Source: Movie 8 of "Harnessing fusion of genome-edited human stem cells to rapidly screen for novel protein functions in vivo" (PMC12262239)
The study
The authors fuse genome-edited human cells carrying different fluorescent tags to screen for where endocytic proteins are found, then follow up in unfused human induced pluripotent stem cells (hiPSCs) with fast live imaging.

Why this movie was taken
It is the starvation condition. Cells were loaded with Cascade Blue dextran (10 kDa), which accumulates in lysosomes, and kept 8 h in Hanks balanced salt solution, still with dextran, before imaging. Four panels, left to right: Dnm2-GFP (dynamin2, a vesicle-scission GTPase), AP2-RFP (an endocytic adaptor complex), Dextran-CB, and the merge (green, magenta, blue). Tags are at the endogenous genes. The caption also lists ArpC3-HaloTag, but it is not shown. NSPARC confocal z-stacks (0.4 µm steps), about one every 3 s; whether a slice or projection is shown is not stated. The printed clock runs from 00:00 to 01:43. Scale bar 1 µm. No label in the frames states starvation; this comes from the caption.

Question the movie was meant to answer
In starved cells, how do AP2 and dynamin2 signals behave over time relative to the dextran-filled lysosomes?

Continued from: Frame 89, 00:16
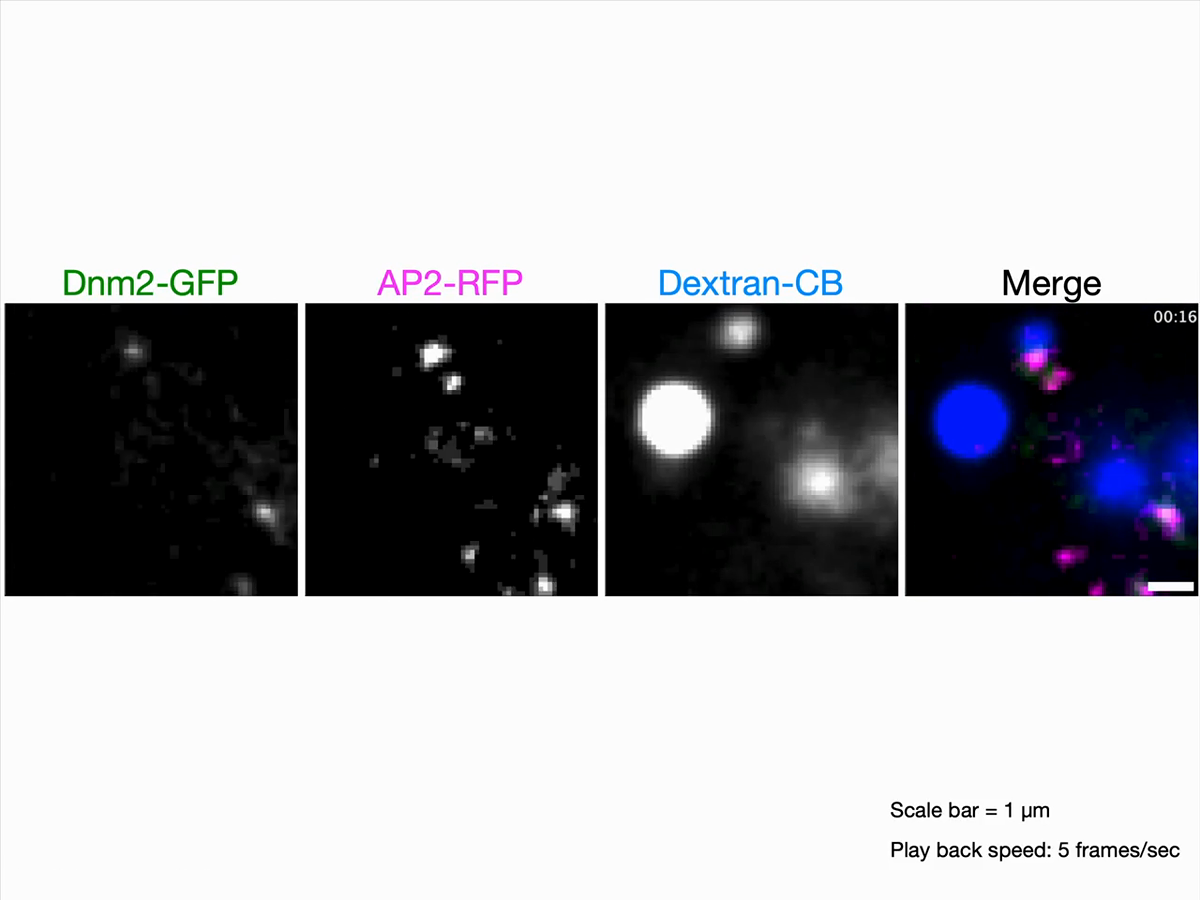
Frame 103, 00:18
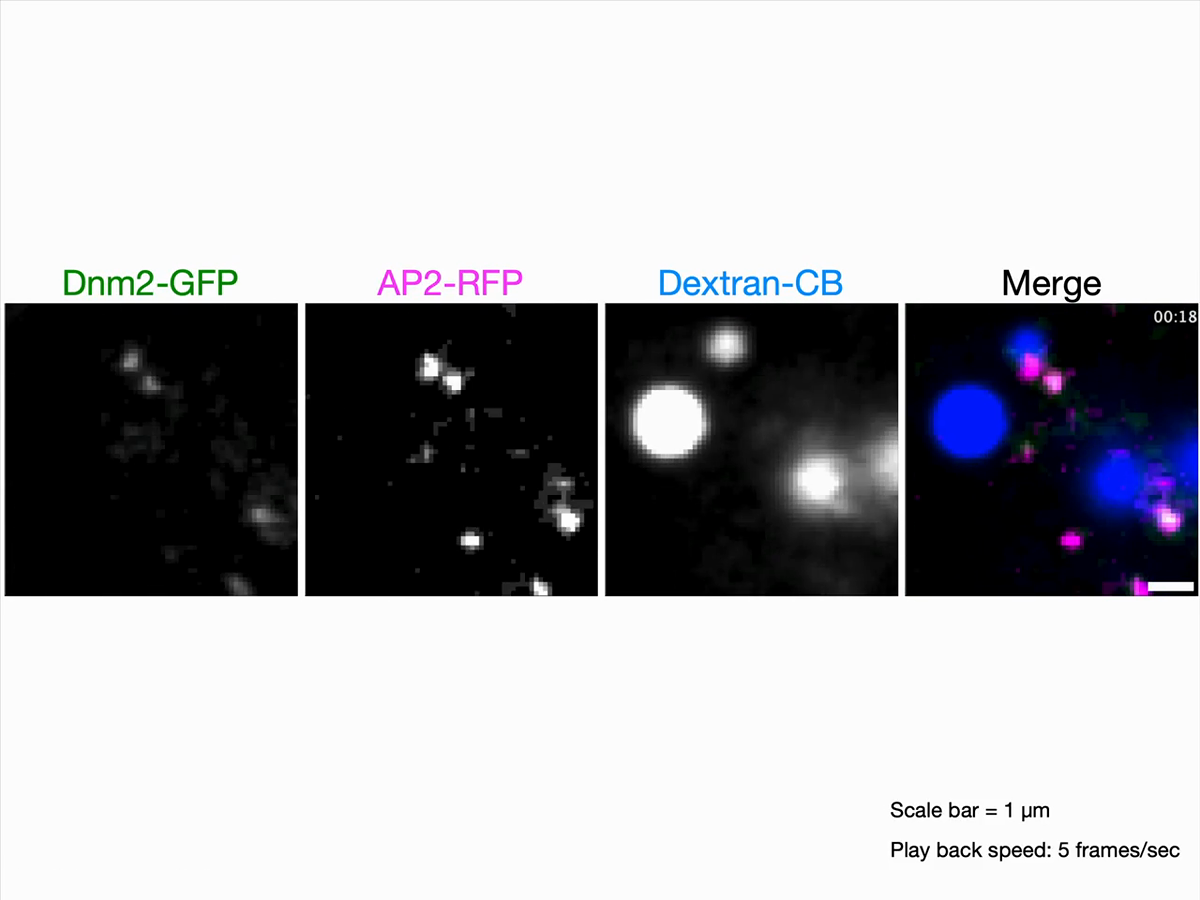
The third dextran compartment and its AP2/dynamin2 punctum now travel together, the strongest sign so far that coat proteins are physically linked to an endolysosome. After abutting, the compartment moves roughly 0.25 µm and the punctum about 0.2 µm in nearly the same direction, toward the larger lysosome, which hardly moves. Their centres remain about 0.5 µm apart. That weakens chance overlap with a plasma-membrane pit, though a small pushed or captured carrier could also keep pace, and contact has lasted only seconds.

Dynamin2 lies about 0.1 µm to the lysosome side of AP2 at each time point from 00:15 to 00:18, where a bud neck would be, but this is near the resolution limit. It then falls by about half with no dextran-containing bud separating, so scission is not shown.

The compact punctum regains dynamin2 away from dextran, continuing its fluctuations, while a lysosome-independent AP2 spot brightens without dynamin2. Beside the smaller lysosome, the punctum keeps both proteins, with more diffuse dynamin2.

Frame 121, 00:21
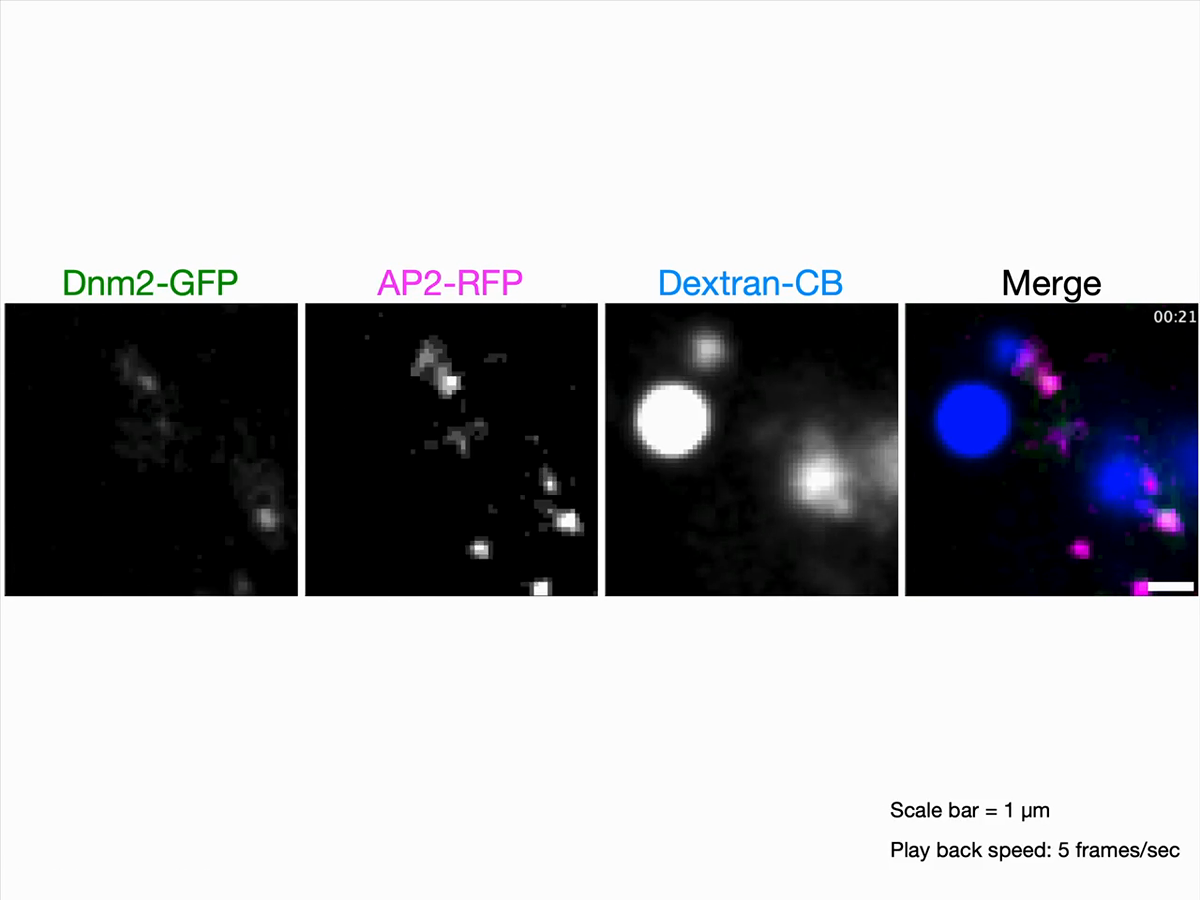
The third dextran compartment and its AP2 punctum stop travelling in step, so my case for a physical link was too strong. The AP2 patch first crowds against the compact punctum until the two are barely resolved at 00:20. The compartment then backs off about 0.4 µm, mostly in the last second. AP2 follows partway but spreads into a dim patch still touching the compartment, with little dynamin2. Coat disassembly, a loosely held carrier or loss of focus would all fit. No dextran-containing bud separates, while the compact punctum stays nearly in place and keeps AP2.

Far from any dextran, a punctum appears at 00:19 with both proteins, loses most AP2 by 00:20 while dynamin2 stays bright, and is gone by 00:21. Dynamin2 outlasting AP2 suits late-stage endocytosis, though about 2 s could also be something crossing focus.

At the smaller lysosome's edge, loose AP2 condenses into a spot with little distinct dynamin2, a possible early coat; the neighbouring double-positive punctum persists.

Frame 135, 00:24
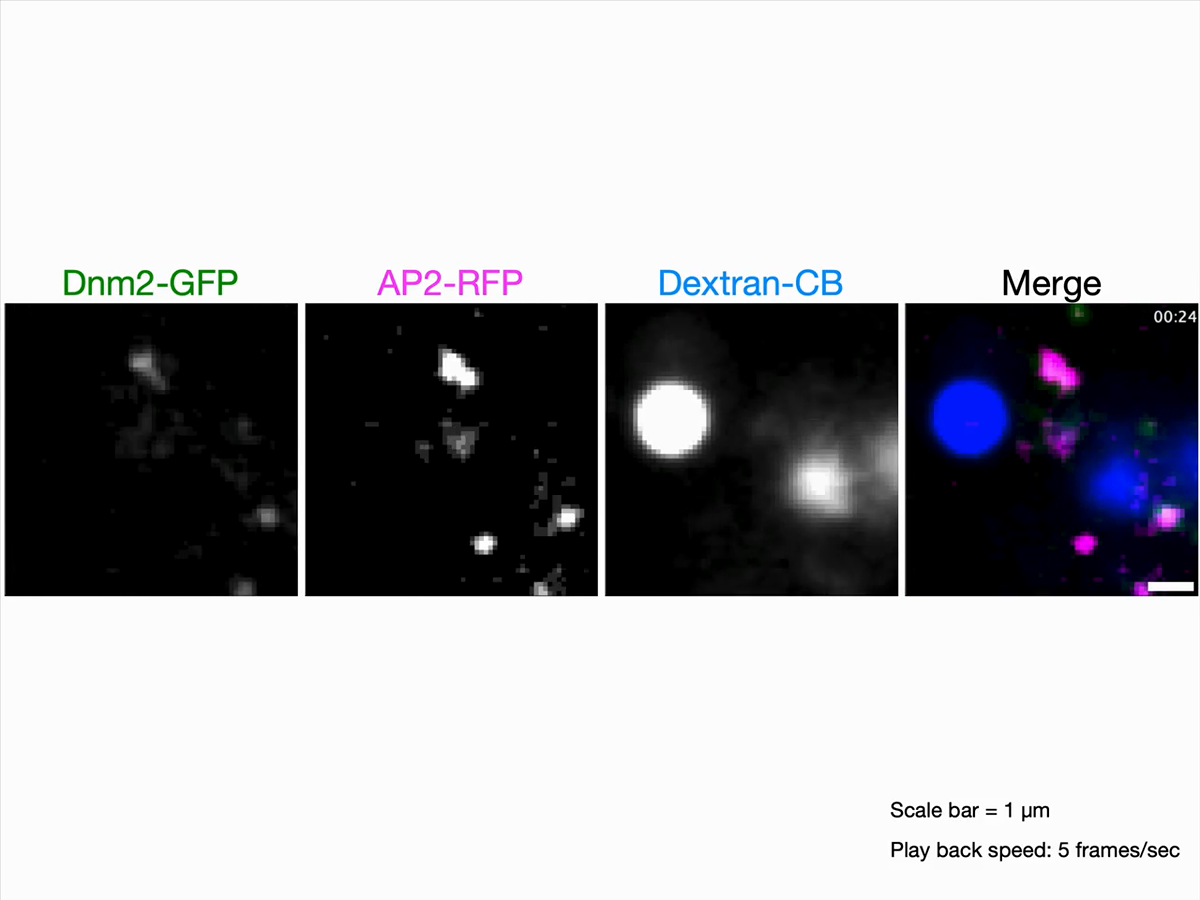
The third dextran compartment parts from its AP2/dynamin2 partner, the clearest evidence yet against a stable bud on that organelle. By 00:22 it has moved a further 0.3 µm in the direction of the larger lysosome, doubling its distance from the AP2 lobe to about 1 µm, and has lost more than half its brightness. Only faint haze is left by 00:24, so it probably left the focal plane as it travelled. Fusion with the larger lysosome is less likely but cannot be excluded, because that lumen is saturated. The loose AP2 patch does the opposite, condensing at 00:22 into a bright lobe against the compact punctum. The two-lobed structure then shifts about 0.4 µm away from where the compartment was, while the larger lysosome barely moves. Dynamin2 recovers, mainly on the newly condensed lobe. Its AP2 had therefore not disassembled, and an independent carrier or crowded plasma-membrane pits fit better than a lysosomal coat.

At the smaller lysosome's edge, the possible early coat breaks up into scattered AP2 without a dynamin2 peak. The neighbouring double-positive punctum and an AP2 spot far from dextran dim briefly at 00:22 and recover, so single-frame AP2 losses should not be read as uncoating.

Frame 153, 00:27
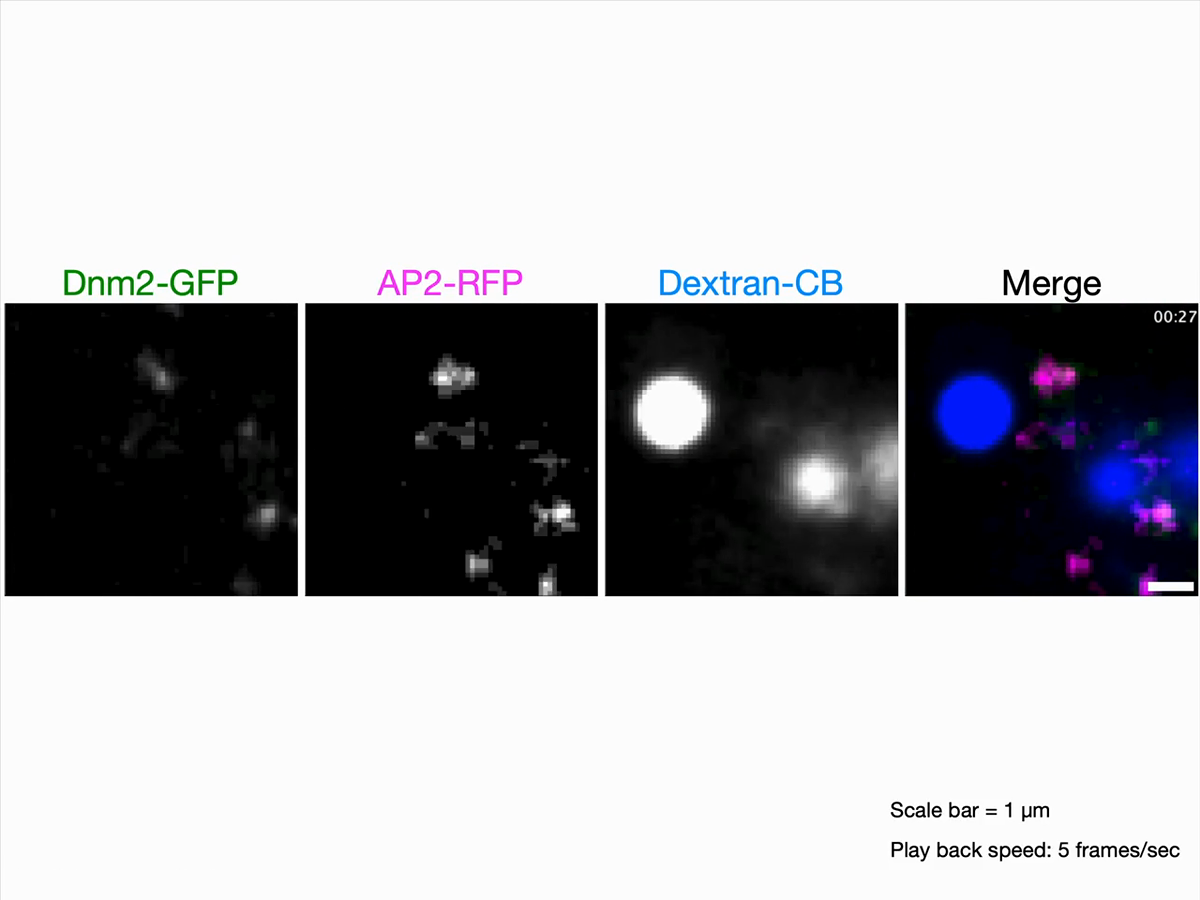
The starved cell's AP2 puncta all become weaker and more scattered by 00:27, with no sign of lysosomal budding. The two-lobed structure stays fairly compact through 00:26, then spreads, and AP2 fragments around the double-positive punctum beside the smaller lysosome in the same frame. Coats at different stages would be unlikely to uncoat together, so a small focus change or weak signal is likelier. Dynamin2 persists at the double-positive punctum, as if its assembly remains.

Far from any dextran, an AP2 spot with little dynamin2 shifts about 0.4–0.5 µm over roughly 2 s, dimming on the way. The larger lysosome moves only about 0.1 µm, in a different direction, so the spot may be a mobile carrier, although one pit fading as another appears would look similar.

Faint AP2 now lies between the smaller lysosome and a dextran-filled neighbour, without a clear dynamin2 spot; one time point cannot show recruitment. The third compartment has not visibly returned.

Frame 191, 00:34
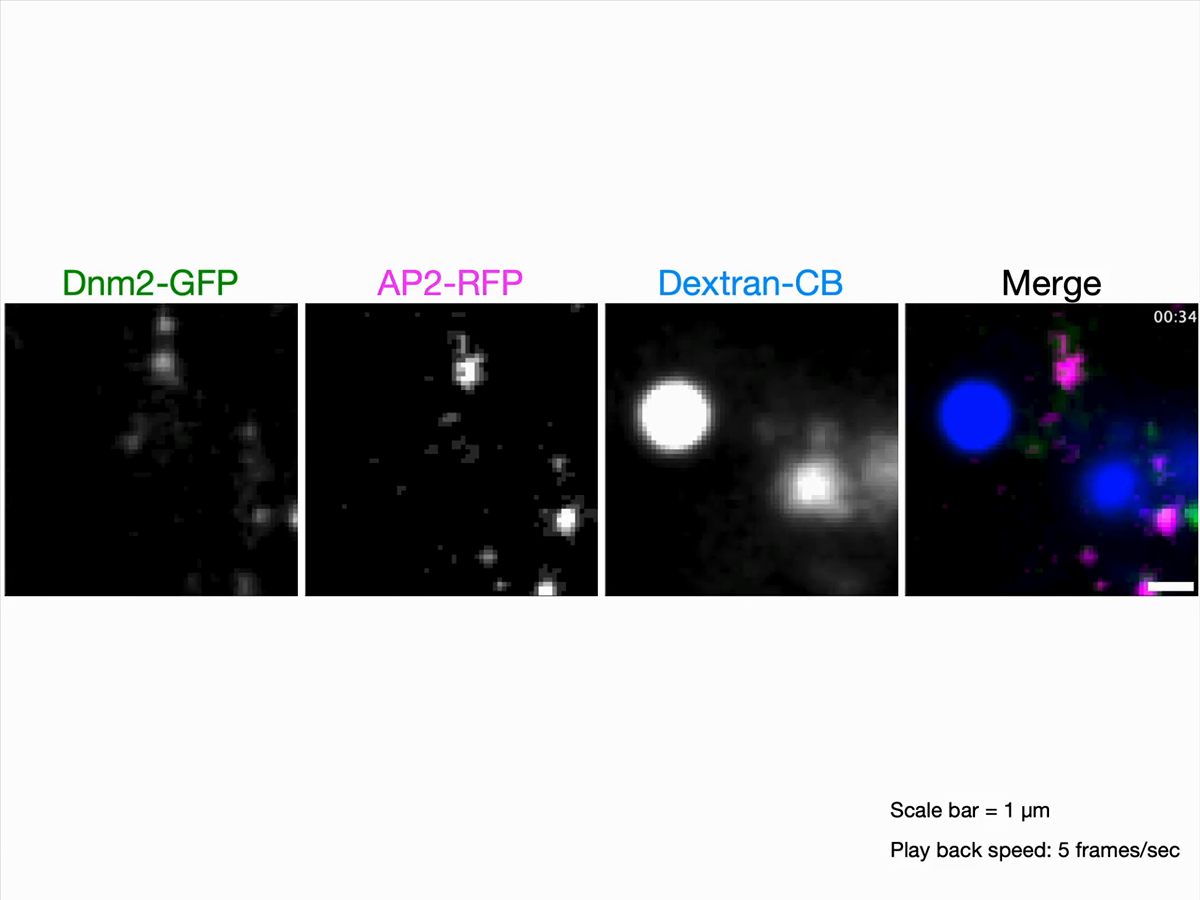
The starved cell's AP2 regathers into compact puncta, so the scattering at 00:27 was not uncoating. The two-lobed structure away from the lysosomes draws into one bright spot by 00:29, as two crowded or overlapping coats might. A dynamin2-rich punctum that flickered beyond it at 00:24–00:26 returns at 00:29 and comes closer, carrying some AP2 at 00:33; by 00:34 a dynamin2 streak nearly bridges the remaining 0.8 µm. It lies well clear of the dextran.

Dynamin2 also gathers without much AP2 about 0.7 µm from the larger lysosome's rim, as a loose spot present from 00:30 to 00:34. Dynamin2 acts on membranes that carry no AP2, so this is probably a separate carrier rather than an AP2 coat, and the gap gives no sign that it sits on the lysosome.

Beside the smaller lysosome, the long-lived punctum brightens in AP2 while its dynamin2 stays low. Dynamin leaving before AP2 is not the order expected of a finished scission. A separate dynamin2 spot brightens just beyond it. The lysosome's faint dextran tail toward this punctum has been there since early in the movie, so it does not track the AP2; a blurred neighbouring endolysosome probably makes it. AP2 between the two dextran compartments condenses into a small spot with only weak dynamin2 nearby.

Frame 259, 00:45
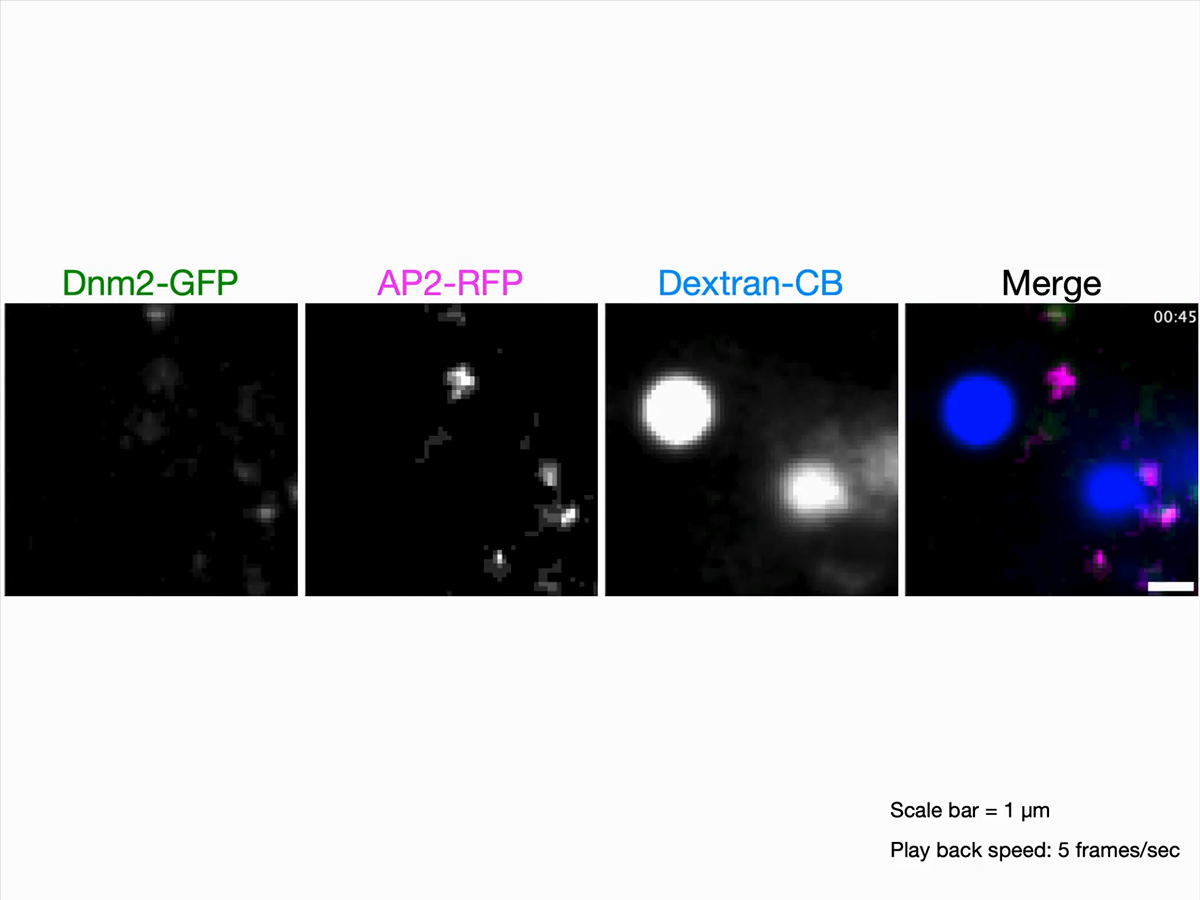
The smaller lysosome gains an AP2/dynamin2 punctum at its rim, making it a fresh candidate for coat assembly on an endolysosome. AP2 comes and goes between this lysosome and its dextran-filled neighbour from 00:36 to 00:39. Dynamin2 then gathers at 00:43, AP2 joins it at 00:44 and is the stronger signal at 00:45, after shifting about 0.2 µm. Dynamin2 arriving first is the reverse of the usual order at plasma-membrane pits, so a ready-made carrier moving in may fit better than a growing coat. The dextran also broadens toward it, though a focus change or the blurred neighbour could do the same. Two or three time points show no neck or separating dextran.

The dynamin2-rich, AP2-poor spot near the larger lysosome is brightest at 00:37–00:40, still 0.6–0.7 µm off its rim, then fades by 00:45 without joining it.

The long-lived punctum keeps both proteins, so its low dynamin2 at 00:34 was not a final departure. The compact AP2 structure away from the lysosomes carries dynamin2 until 00:44, then loses more than half of it at 00:45 while most AP2 remains. Earlier losses there reversed, so this is not yet scission.

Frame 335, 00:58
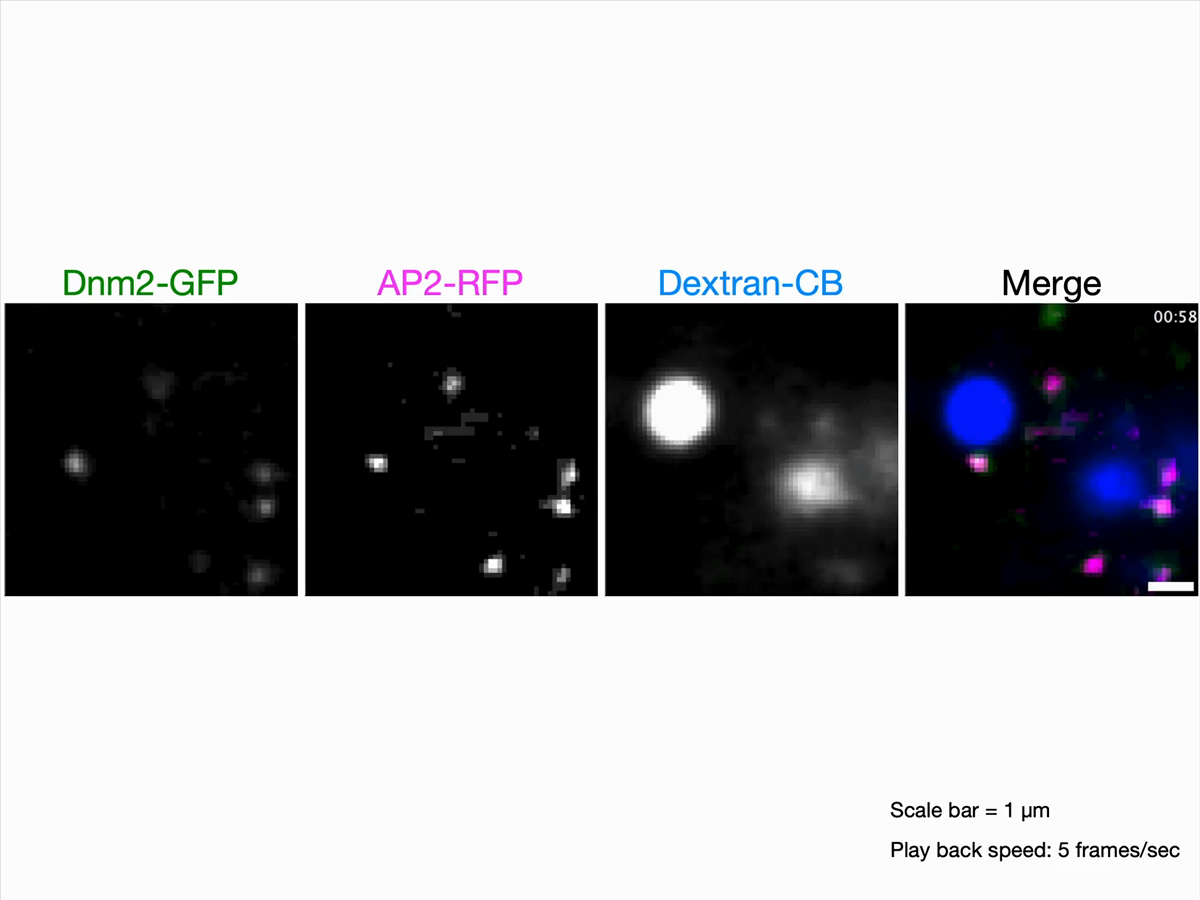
The larger lysosome gains an AP2/dynamin2 punctum at its edge, its best candidate since the start for coat proteins acting there, and dynamin2 builds up ahead of AP2. At 00:54 a diffuse dynamin2 patch with a trace of AP2 lies on the rim, where neither was detectable a second earlier. It condenses and brightens to a dynamin2 peak at 00:56, while AP2 is still rising at 00:58. At plasma-membrane pits in other cells dynamin2 builds up gradually on clathrin and surges as the vesicle is released (PMC5927468), so this is not the ordinary coat sequence. Assembly on the lysosome would fit, as would a dynamin-bearing carrier that arrives or enters focus and then shows AP2. Its centre moves from the rim to about 0.4 µm outside it by 00:57–00:58, with no dextran visible inside, so a departing bud, carrier or pit all remain possible.

The smaller lysosome's rim punctum fades by 00:50. AP2 regathers with dynamin2 from 00:54, about half a micrometre farther out, weakening my case for a coat fixed on that lysosome. The long-lived neighbour persists. The compact AP2 structure away from the lysosomes loses most of its AP2 by 00:47, just after its dynamin2, as a finished endocytic event might, and AP2 recompacts there only at about 00:57.

